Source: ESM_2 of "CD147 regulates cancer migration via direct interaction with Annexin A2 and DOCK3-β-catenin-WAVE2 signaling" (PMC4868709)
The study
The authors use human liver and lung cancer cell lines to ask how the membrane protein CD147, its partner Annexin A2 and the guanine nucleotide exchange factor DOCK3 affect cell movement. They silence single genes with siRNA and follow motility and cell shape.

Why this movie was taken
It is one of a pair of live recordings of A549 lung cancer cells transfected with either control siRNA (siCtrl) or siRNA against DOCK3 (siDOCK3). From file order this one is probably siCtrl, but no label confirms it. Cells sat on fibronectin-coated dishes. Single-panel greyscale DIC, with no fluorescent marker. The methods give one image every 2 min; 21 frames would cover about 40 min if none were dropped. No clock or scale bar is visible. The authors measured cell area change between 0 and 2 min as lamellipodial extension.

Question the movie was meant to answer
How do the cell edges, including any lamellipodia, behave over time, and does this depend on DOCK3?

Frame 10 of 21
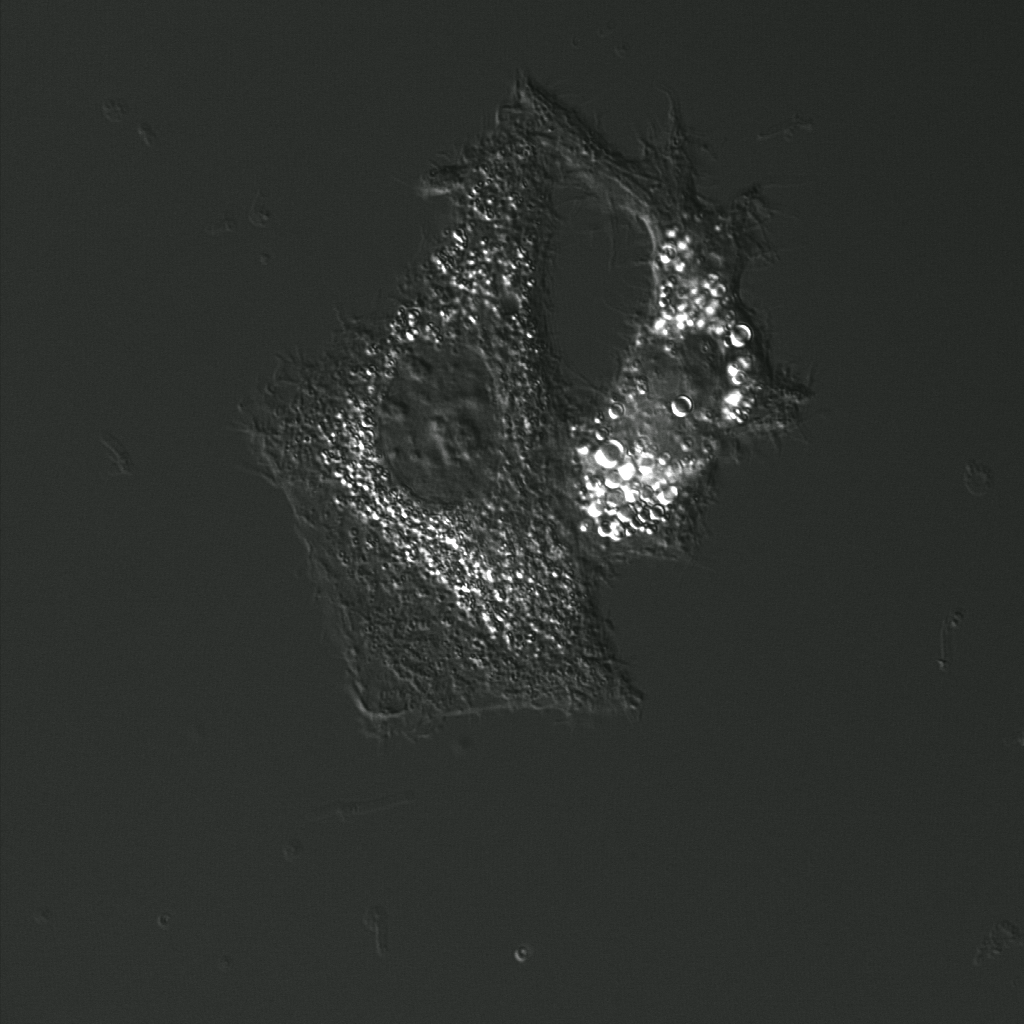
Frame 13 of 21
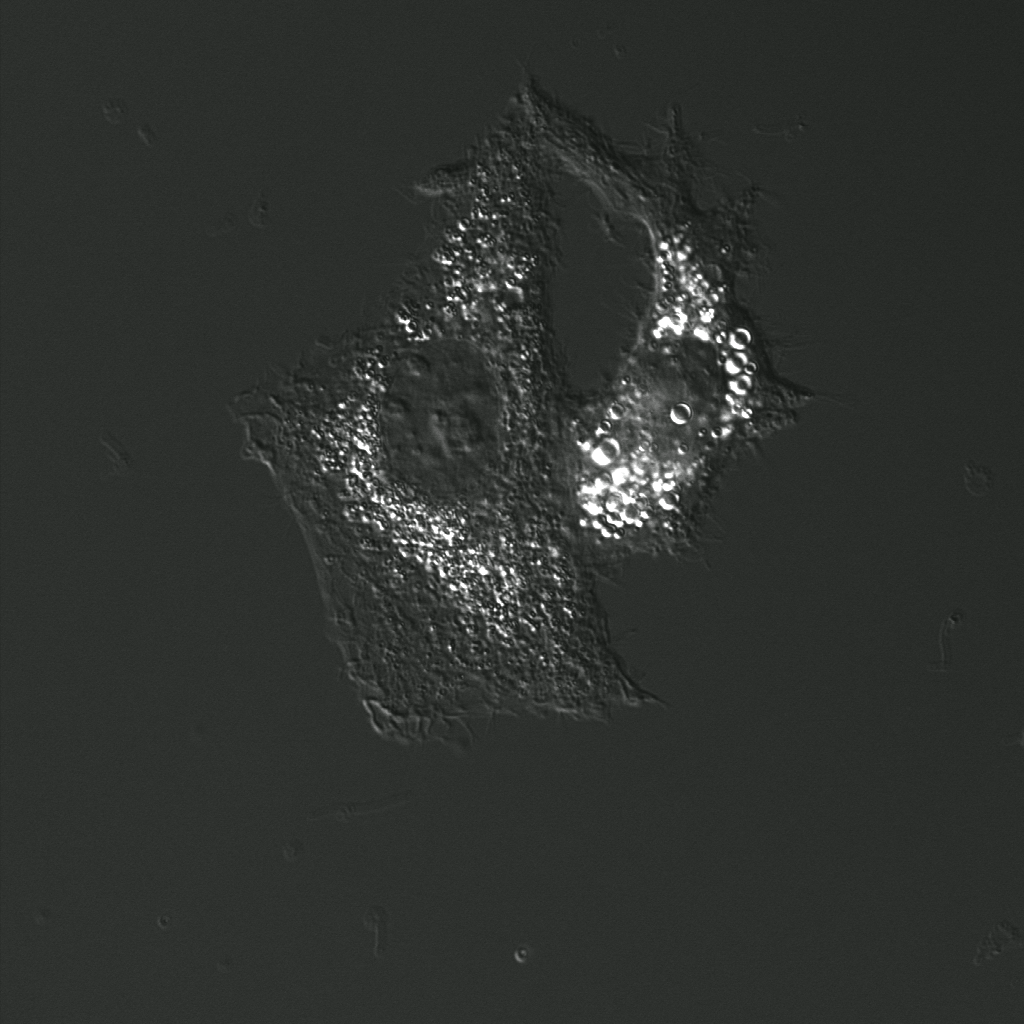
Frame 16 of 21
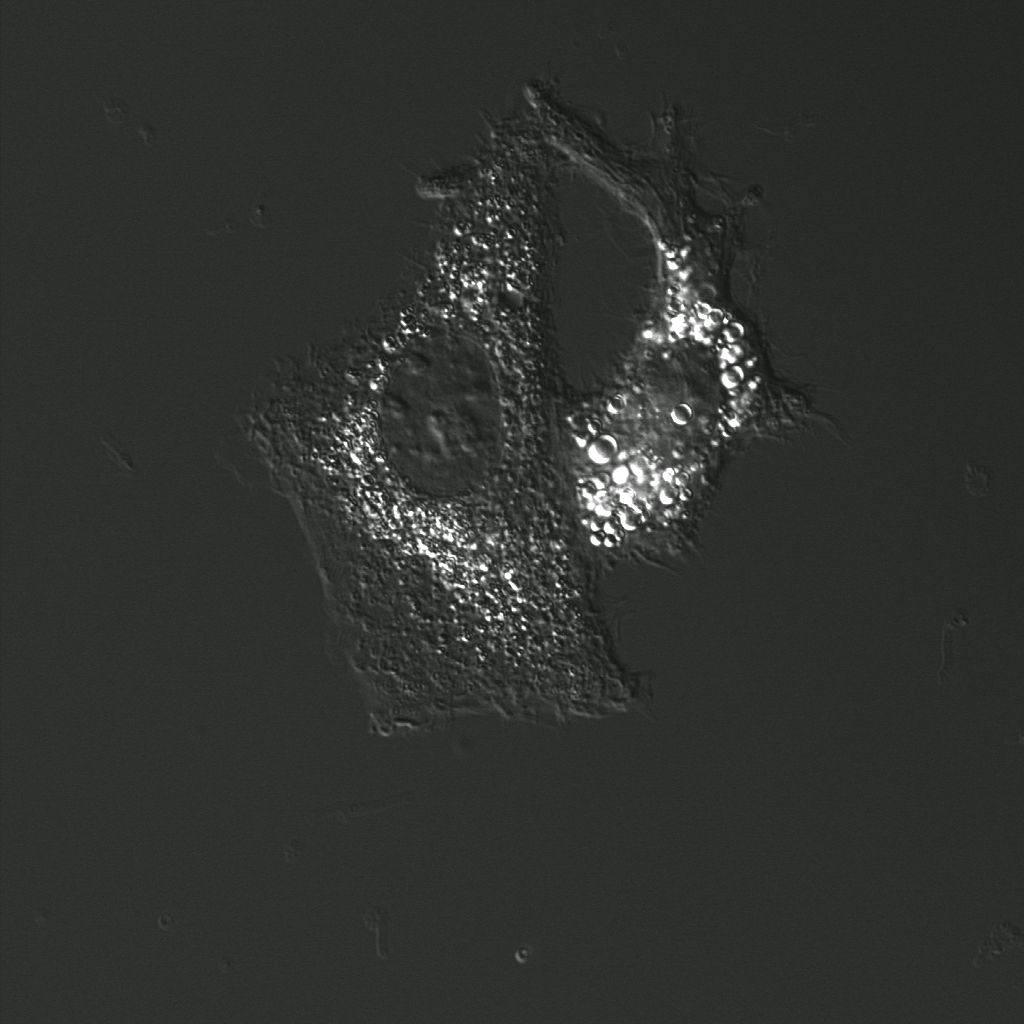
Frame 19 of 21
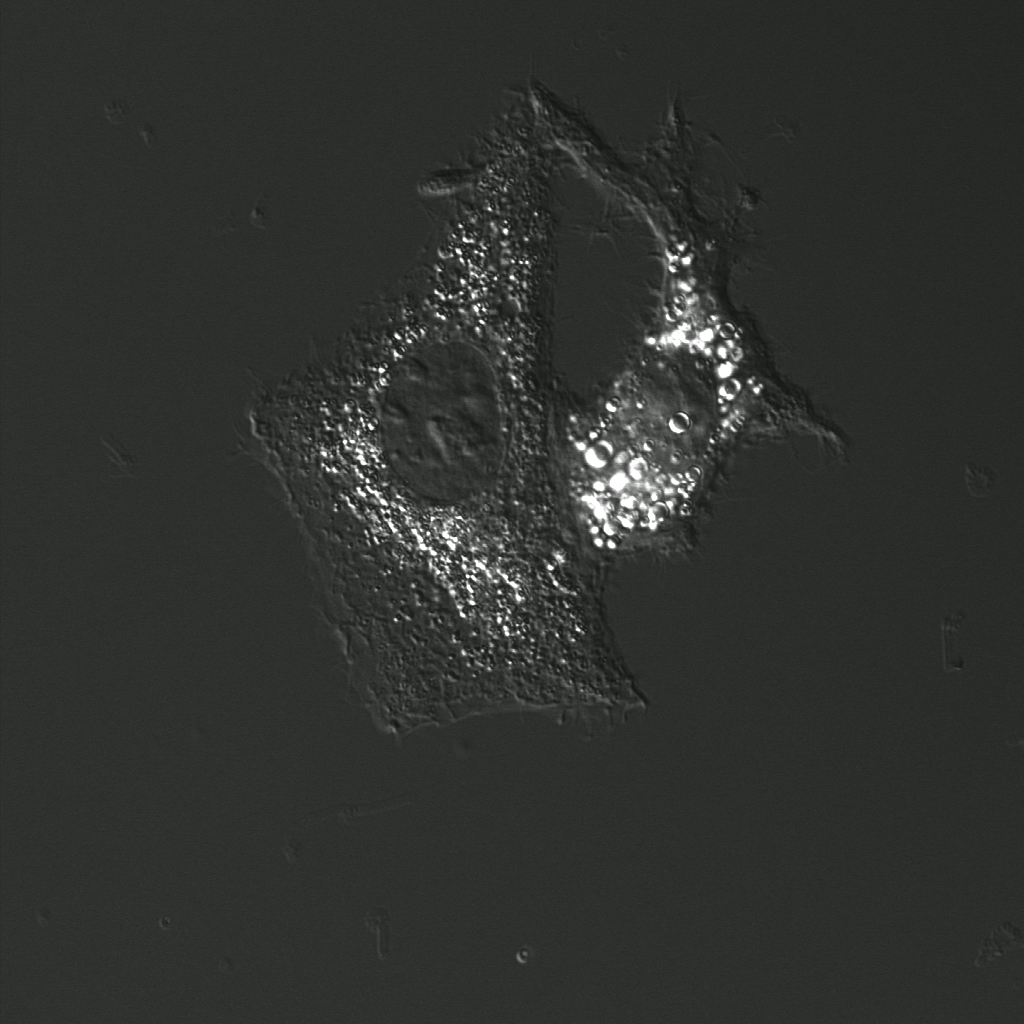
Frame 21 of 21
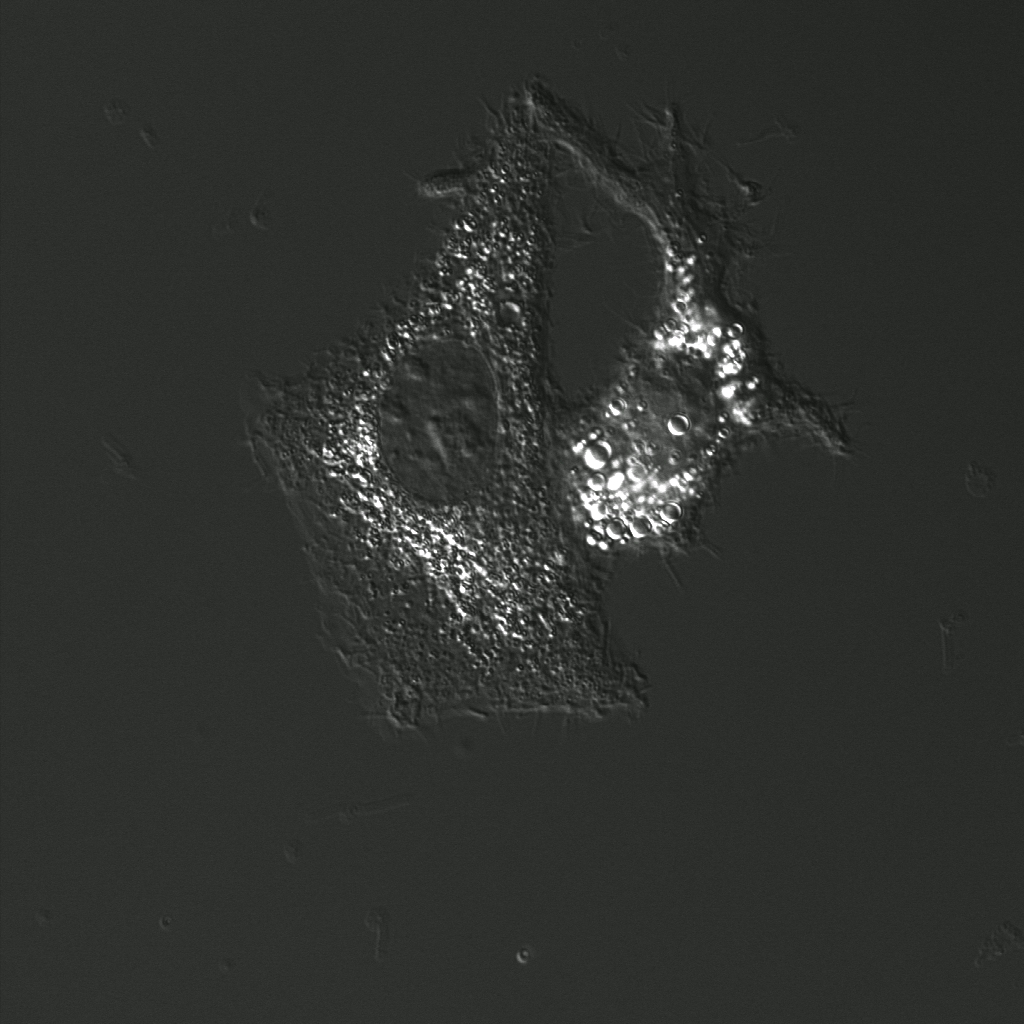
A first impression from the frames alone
A withdrawn projection regrows along the line of the fibre it left, then passes its earlier reach. Seen: the projection is pointed around frame 13 and blunt with a thin trailing fibre at frame 16. It lengthens again along about the same line through frames 17-19 and ends at frames 20-21 longer than at the start. It is the most lasting protrusion in the movie. Known: dividing cells can respread along retraction fibres. Inference: an interphase cancer cell may use a recently abandoned fibre as adhesive memory, choosing a direction without a broad lamellipodium. New fibres also fan out, so ordinary filopodial growth into the same area is a real alternative.

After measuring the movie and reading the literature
Outgrowth follows new filopodia, not an old fibre
The side projection of one cancer cell does lengthen by more than half late in the movie, but the thin fibre it grows along is newly extended into empty ground rather than left behind by an earlier withdrawal, and almost all other such fibres are not followed by the cell.

The smaller cell carries a pointed side projection. For fifteen frames, about 30 min at the stated interval, this corner works in place: filopodia shoot out and vanish, and the thick margin stays 70-85 px from a fixed point inside the cell. From frame 16 new fibres fan out down and to the right, and the thick margin follows, reaching 107 px at frame 18 and about 122 px at frames 20-21. Drift is about 6 px and was removed. This is the deepest of six advances found in the movie. The outgrowth, and its line along the frame-16 fibre, are real, in one event in one cell.

The history the first reader attached to it does not hold. A retraction fibre marks ground the cell once covered, and the body lay under the frame-16 fibre in none of the 15 earlier frames. A template match finds no such fibre at frames 14 or 15 within background limits, so one would have to be weaker than about 6% of the frame-16 signal. Nor was the projection clearly withdrawn: it is blunter at frame 16 than at 13 but not shorter. Against a wholly fresh site, the match rises above background at frames 2, 5 and 10, probably from other passing filopodia.

What remains is that new filopodia came first and the margin filled in after. Whether they steered it is untested, and the count warns against assuming so: of 39 sightings of long filopodia over body-free ground, the body followed 1, this one, and filopodia clearly led only 1 of the 6 advances. DIC shows no adhesions, and cutting or faster imaging cannot be done here. The order itself is known: lamellipodia advance along adherent filopodial shafts within minutes (PMC4167701). Respreading along retraction fibres is known after mitosis (PMC7614879), a different setting.

One weak idea survives. A filopodium at frame 14 ran nearly the same way, about 4 px off, and was gone at frame 15; vacated filopodial pixels are re-covered somewhat more often than neighbours (12.3% against 7.1%). Faint fibres crossing the detection threshold would give this too.

The companion movie has one comparable corner, with filopodia but no net advance. One field per condition says nothing about DOCK3.

A correction matters for reuse. The supplement and Figure 4i identify this movie as siDOCK3 and the companion as siCtrl, the reverse of the background's guess. The paper measures area change between 0 and 2 min, and does not mark this tip; Figures 3, 5 and 6 do not show the recording.

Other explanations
1) Regrowth on a retraction fibre (first reader). For: the outgrowth follows the f16 fibre's line. Against: body never there in 15 of 15 earlier frames, no fibre detected at f15. A fibre under about 6% of the f16 signal, or ground covered before f1, is not excluded. About 4%.
2) Short-lived memory of a filopodial track. For: an f14 filopodium ran at a similar angle (55 vs 50 deg), median 4 px from the f16 fibre, and was gone at f15; vacated filopodial pixels in main are re-covered at 12.3% vs 7.1% nearby (difference CI 0.026-0.079), and 12.2% vs 7.0% with the tip excluded. Against: threshold flicker of faint fibres gives the same excess; only 30 of 161 f14 pixels overlap the f16 fibre; the template match at f14 is within the null. About 6%.
3) Lamellar advance with filopodia as bystanders. For: 38 of 39 long filopodia on body-free ground are not followed; the movie is siDOCK3, reported to raise lamellipodium formation. Against: fibre tips lead the thick margin by about 29-39 px at f16-18. Not separable from guidance without markers; about as likely as guidance.
4) Drift, focus or segmentation artefact. Against: drift is 6 px and corrected; growth is plain by eye. Under 2%.

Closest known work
Nearest: PMC4167701 (opened). After a filopodium extends and adheres, the lamellipodium advances along its shaft and overruns the adhesion within minutes. Same: order of events and timescale, on fibronectin. Differs: rat embryonic fibroblasts, integrin marker. Left as new: only that the order is seen once in an A549 cell without markers, which adds nothing in kind.
PMC2910478 (opened): filopodia protrude with or ahead of the edge, and filopodia, microspikes and retraction fibres are interconvertible; regrowth on an abandoned fibre is not tested in the passages read.
PMC7614879 (opened): daughter cells respread along retraction fibres after mitosis; the basis for the first reader's idea, but in dividing cells with persistent fibres.
PMC10165398 (abstract only): interphase rounding with retraction fibres.
PMC3817791 (abstract only): Rac-deficient fibroblasts lack lamellipodia; bears only on Rac independence.

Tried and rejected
First tip measure (13-px opening) was broken by holes in the textured cell; replaced by filled masks. s003 fate and memory rates were discarded: its segmented body flickers and the single-speck registration was noisy, giving implausible 50% rates; so the event count was made in main only. Main fate rates at lag 1 (6-9% at 8-18 px vs 1.5-6% for empty pixels) suggest a weak lead of filopodia, but lag 3 beyond 18 px reverses it, and pixels are clustered. The memory excess is not used as evidence, since threshold flicker was not excluded. The template search allows 5 px shifts, and its matches at f19-21 sit at the search limit because the body now fills the region, so they do not show the fibre persisting. Distances stay in pixels: the Fig 4i bar has no stated length in its legend.

